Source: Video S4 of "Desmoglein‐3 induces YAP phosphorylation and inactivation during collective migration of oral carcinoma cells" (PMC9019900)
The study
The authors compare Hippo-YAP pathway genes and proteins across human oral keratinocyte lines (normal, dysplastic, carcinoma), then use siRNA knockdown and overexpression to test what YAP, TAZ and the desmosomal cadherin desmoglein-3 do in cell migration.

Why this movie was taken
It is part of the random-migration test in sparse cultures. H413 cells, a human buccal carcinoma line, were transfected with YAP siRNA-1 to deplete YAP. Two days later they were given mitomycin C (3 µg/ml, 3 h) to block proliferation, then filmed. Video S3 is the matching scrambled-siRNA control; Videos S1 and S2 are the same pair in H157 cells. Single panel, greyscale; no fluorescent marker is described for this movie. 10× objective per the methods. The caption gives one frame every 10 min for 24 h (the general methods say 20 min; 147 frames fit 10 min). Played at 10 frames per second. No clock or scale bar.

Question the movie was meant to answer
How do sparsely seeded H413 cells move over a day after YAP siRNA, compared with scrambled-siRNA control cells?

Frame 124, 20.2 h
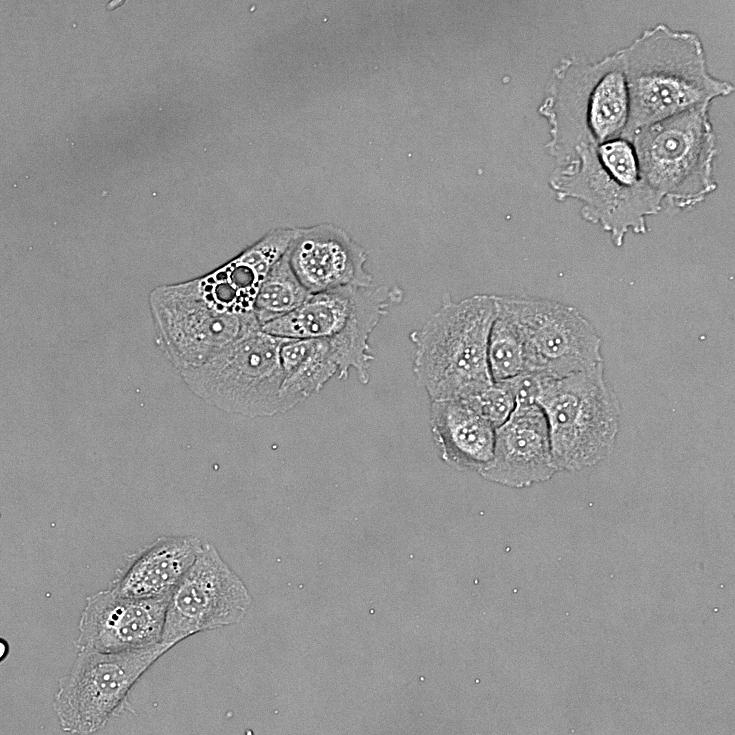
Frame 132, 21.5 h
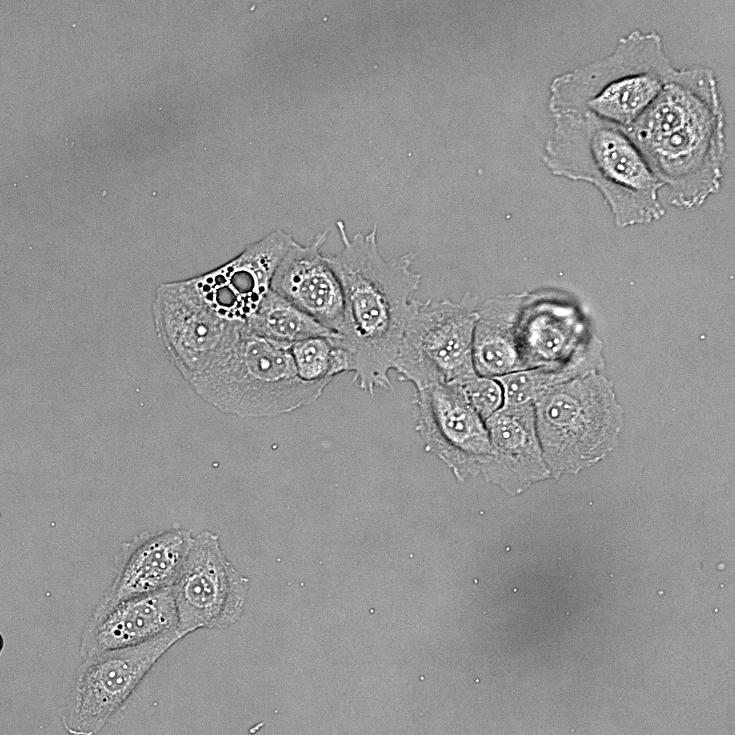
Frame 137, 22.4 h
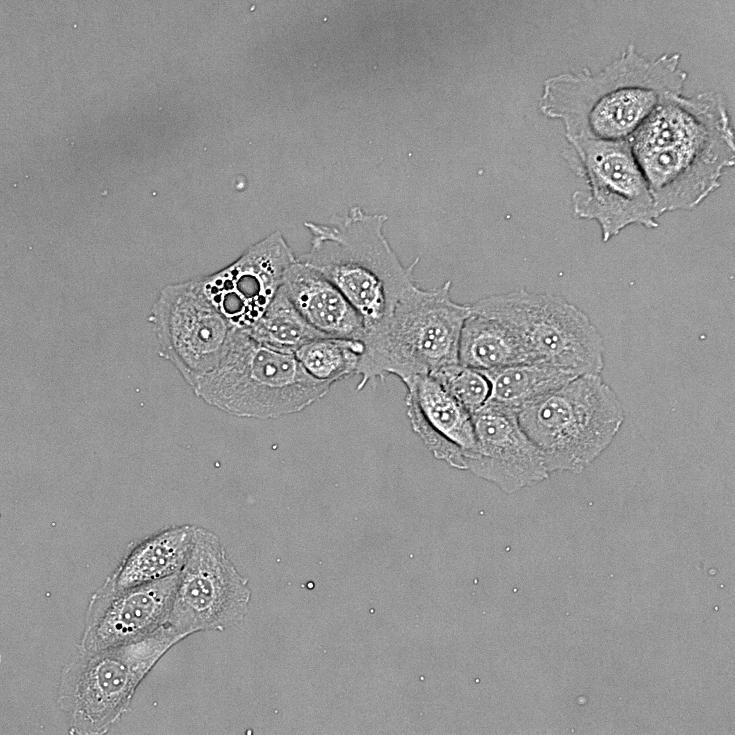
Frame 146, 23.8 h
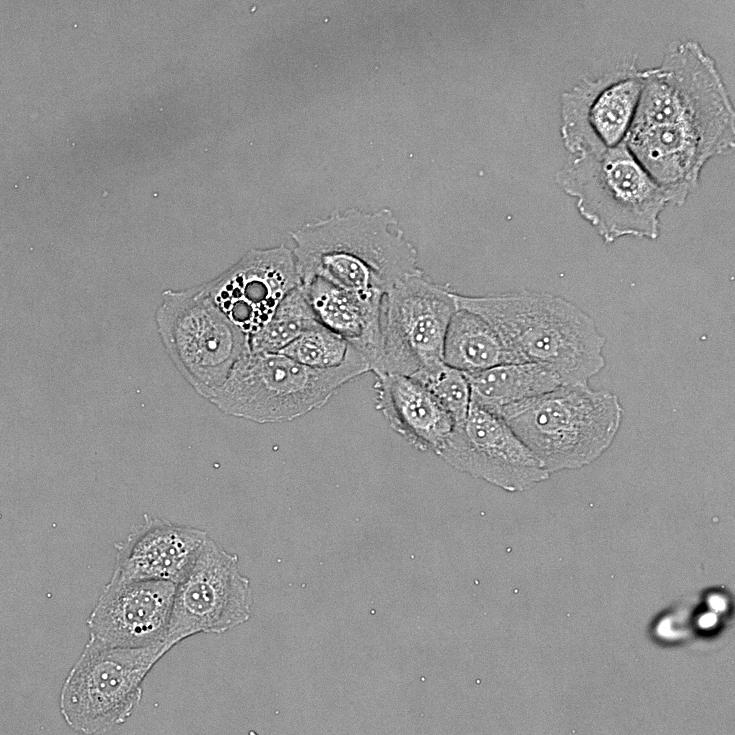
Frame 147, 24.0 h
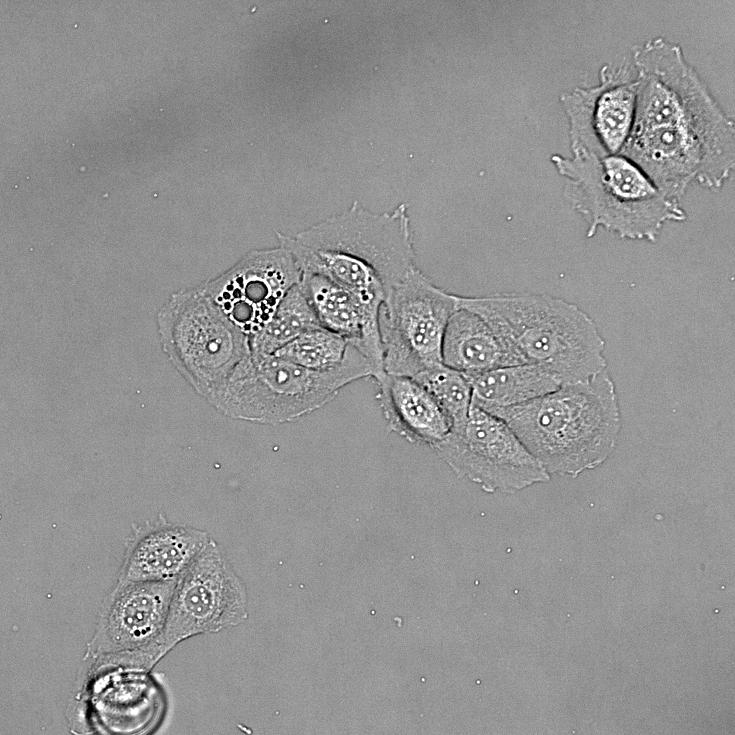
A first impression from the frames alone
Two neighbours lose their border within about 20 min, then their nuclei abut inside one outline: possible spontaneous fusion. Seen: a sharp border at 20.2 h fades between 20.4 and 20.7 h. The two nuclei close up and sit in shared granular cytoplasm, and the pair narrows and rebroadens as one body to 24.0 h. Established: carcinoma cells can fuse spontaneously at low rates, and fused cells can gather their nuclei. Inference: fusion after the border had been held in a taut four-cell cross for hours. Overlap could hide a border, as probably happened in the round island, but there the nuclei spread apart while here they stay pressed together. A binucleate product after YAP siRNA and mitomycin C would be unexpected and would affect cell counts and tracking.

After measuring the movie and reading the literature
Two neighbouring cancer cells appear to merge
In one film of oral cancer cells, one pair of neighbours that had stayed separate for 20 hours lost the visible border between them in about 20-30 minutes, and their two nuclei then sat side by side inside one cell outline for the remaining 3.3 hours.

Multinucleate cancer cells can arise by failed division or by fusion of neighbours; a still image cannot say which. This movie appears to catch one merger. The deciding tests, a membrane marker and label mixing, cannot be run on it, so fusion is inferred from shape and motion.

In the upper-right island four H413 cells stay together all day. The two right-hand cells are easily told apart: one nucleus has several small nucleoli, the other a single large one. They are separate cells from the first frame. The straight dark border between them is present in all 14 frames to 20.4 h, breaks up at 20.5 h and is absent in all 21 frames from 20.7 h. Meanwhile the nuclei move from about 50 to 22 px apart in roughly 50 min and stay 21-29 px apart to 24.0 h; the three other neighbour pairs stay at about 44-68 px.

Border loss alone is weak evidence: at 0.5-1.7 h the island flattened, this pair's nuclei were only 32-42 px apart, and borders faded and returned. The later event differs. Only one border is lost, for 3.3 h. When the pair contracts, which normally darkens borders, one dark hull forms around both nuclei, with only a bright seam between. Dark droplets, absent near the single-nucleolus nucleus in frames 113-125, later lie level with or beyond it, although that cell had its own droplets early in the movie. A border index afterwards (mean 122) matches that between nuclei of one trinucleate cell in Video S3 (120-123), but its ranges before and after touch. The case rests on the combination.

Merger is the best reading, about 85%. Hidden overlap remains possible (13%). So does re-merging of sisters through an old bridge (15%, within the 85%): granules lie on the border and ancestry was not filmed, though 20 h of separation and unlike nucleoli argue against it.

No clear event was found in four other movies viewed by sampling. Multinucleate H413 cells occur in scrambled and vector controls, so nothing ties this event to YAP loss; knockdown raises E-cadherin in H413. Mitomycin C was used throughout, so its role cannot be judged.

The paper uses these movies for distance and speed (Fig. 2C), and the parts examined do not mention fusion. Oral carcinoma cells are known to fuse spontaneously with epithelial or endothelial cells, and carcinoma cells of one line can fuse. What remains new is the time course of a single probable merger, and a caution that one tracked 'cell' may hold two nuclei.

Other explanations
1. Overlap or flattening hides an intact border: about 13%. For: at 0.5-1.7 h the whole island flattened, borders faded and came back, with this pair only 32-42 px apart. Against: then borders faded across the island and returned on contraction; at 20.7-24 h only this border is missing, it does not return in the contractions at frames 133 and 138-140, and one hull wraps both nuclei.
2. Late failure of abscission (sisters re-merging through a retained bridge): about 15%, counted within the 85%. For: small granules sit on the UR-LR border from about frame 75 and at the vertex afterwards; one could be a midbody remnant. Against: two bordered cells from frame 1, 20 h before, and very different nucleolar patterns. Ancestry was not filmed.
3. Engulfment (entosis): <2%. Neither cell rounds up inside a vacuole; both nuclei keep clear nucleoli.
4. Imaging artefact (focus, splice, compression): <1% (neighbouring borders stay sharp).
5. Caused by YAP siRNA or mitomycin C: cannot tell. One event, no rate; multinucleate H413 cells also occur in scrambled and vector controls, also mitomycin-treated. YAP depletion raised E-cadherin and alpha-catenin in H413 (Fig. S6), so simple junction loss is not the expected cause.

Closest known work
Nearest: PMC5822897 (opened by passage): spontaneous fusion in co-culture of CAL-27 oral carcinoma cells with immortalised oral epithelial cells, raised by hypoxia. Same: oral squamous carcinoma, no added fusogen. Differs: heterotypic and another line; the passages read report fused-cell rates, not a filmed merger.
PMC5256027 (opened by passage): SCC-9 with endothelial cells, spontaneous fusion 0.7-0.8%, 1.5-1.6% with TNF-alpha; nuclear distance varies between hybrids. Differs: heterotypic, two-colour hybrids.
PMC6558479 (opened by passage): same-line fusion in HCT116 and LoVo by two colours, after CoCl2; states that spontaneous fusion is common in neoplasia. Differs: colorectal, CoCl2-induced.
PMC2669054 (abstract only): live video in myxofibrosarcoma; fusion versus division without cytokinesis.
PMC4881464 (abstract only): review of cancer cell fusion.
Left as new: only the filmed time course of one probable same-line merger in H413.

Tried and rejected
Dark-line minimum along the internuclear axis: confounded by nucleolar halos; replaced with 41-px oriented lines, still not decisive alone. Drift by phase correlation on near-empty background: failed. Automatic tracks before frame 110 and of the L cell after about frame 13: wrong features on overlay, not used. S3 giant cell fusing with a neighbour: rejected, it is trinucleate from frame 1 and the neighbours keep their borders. S7 vacuolated cell: already binucleate in the first close-up viewed, origin unseen. S8 right-hand binucleate: origin unresolved after a nearby division and overlap. S2 pairs going from two nuclei to one: one partner rounds up or leaves. YAP-and-fusion searches gave no direct link. A full cell-by-cell search of the control movies was not done.

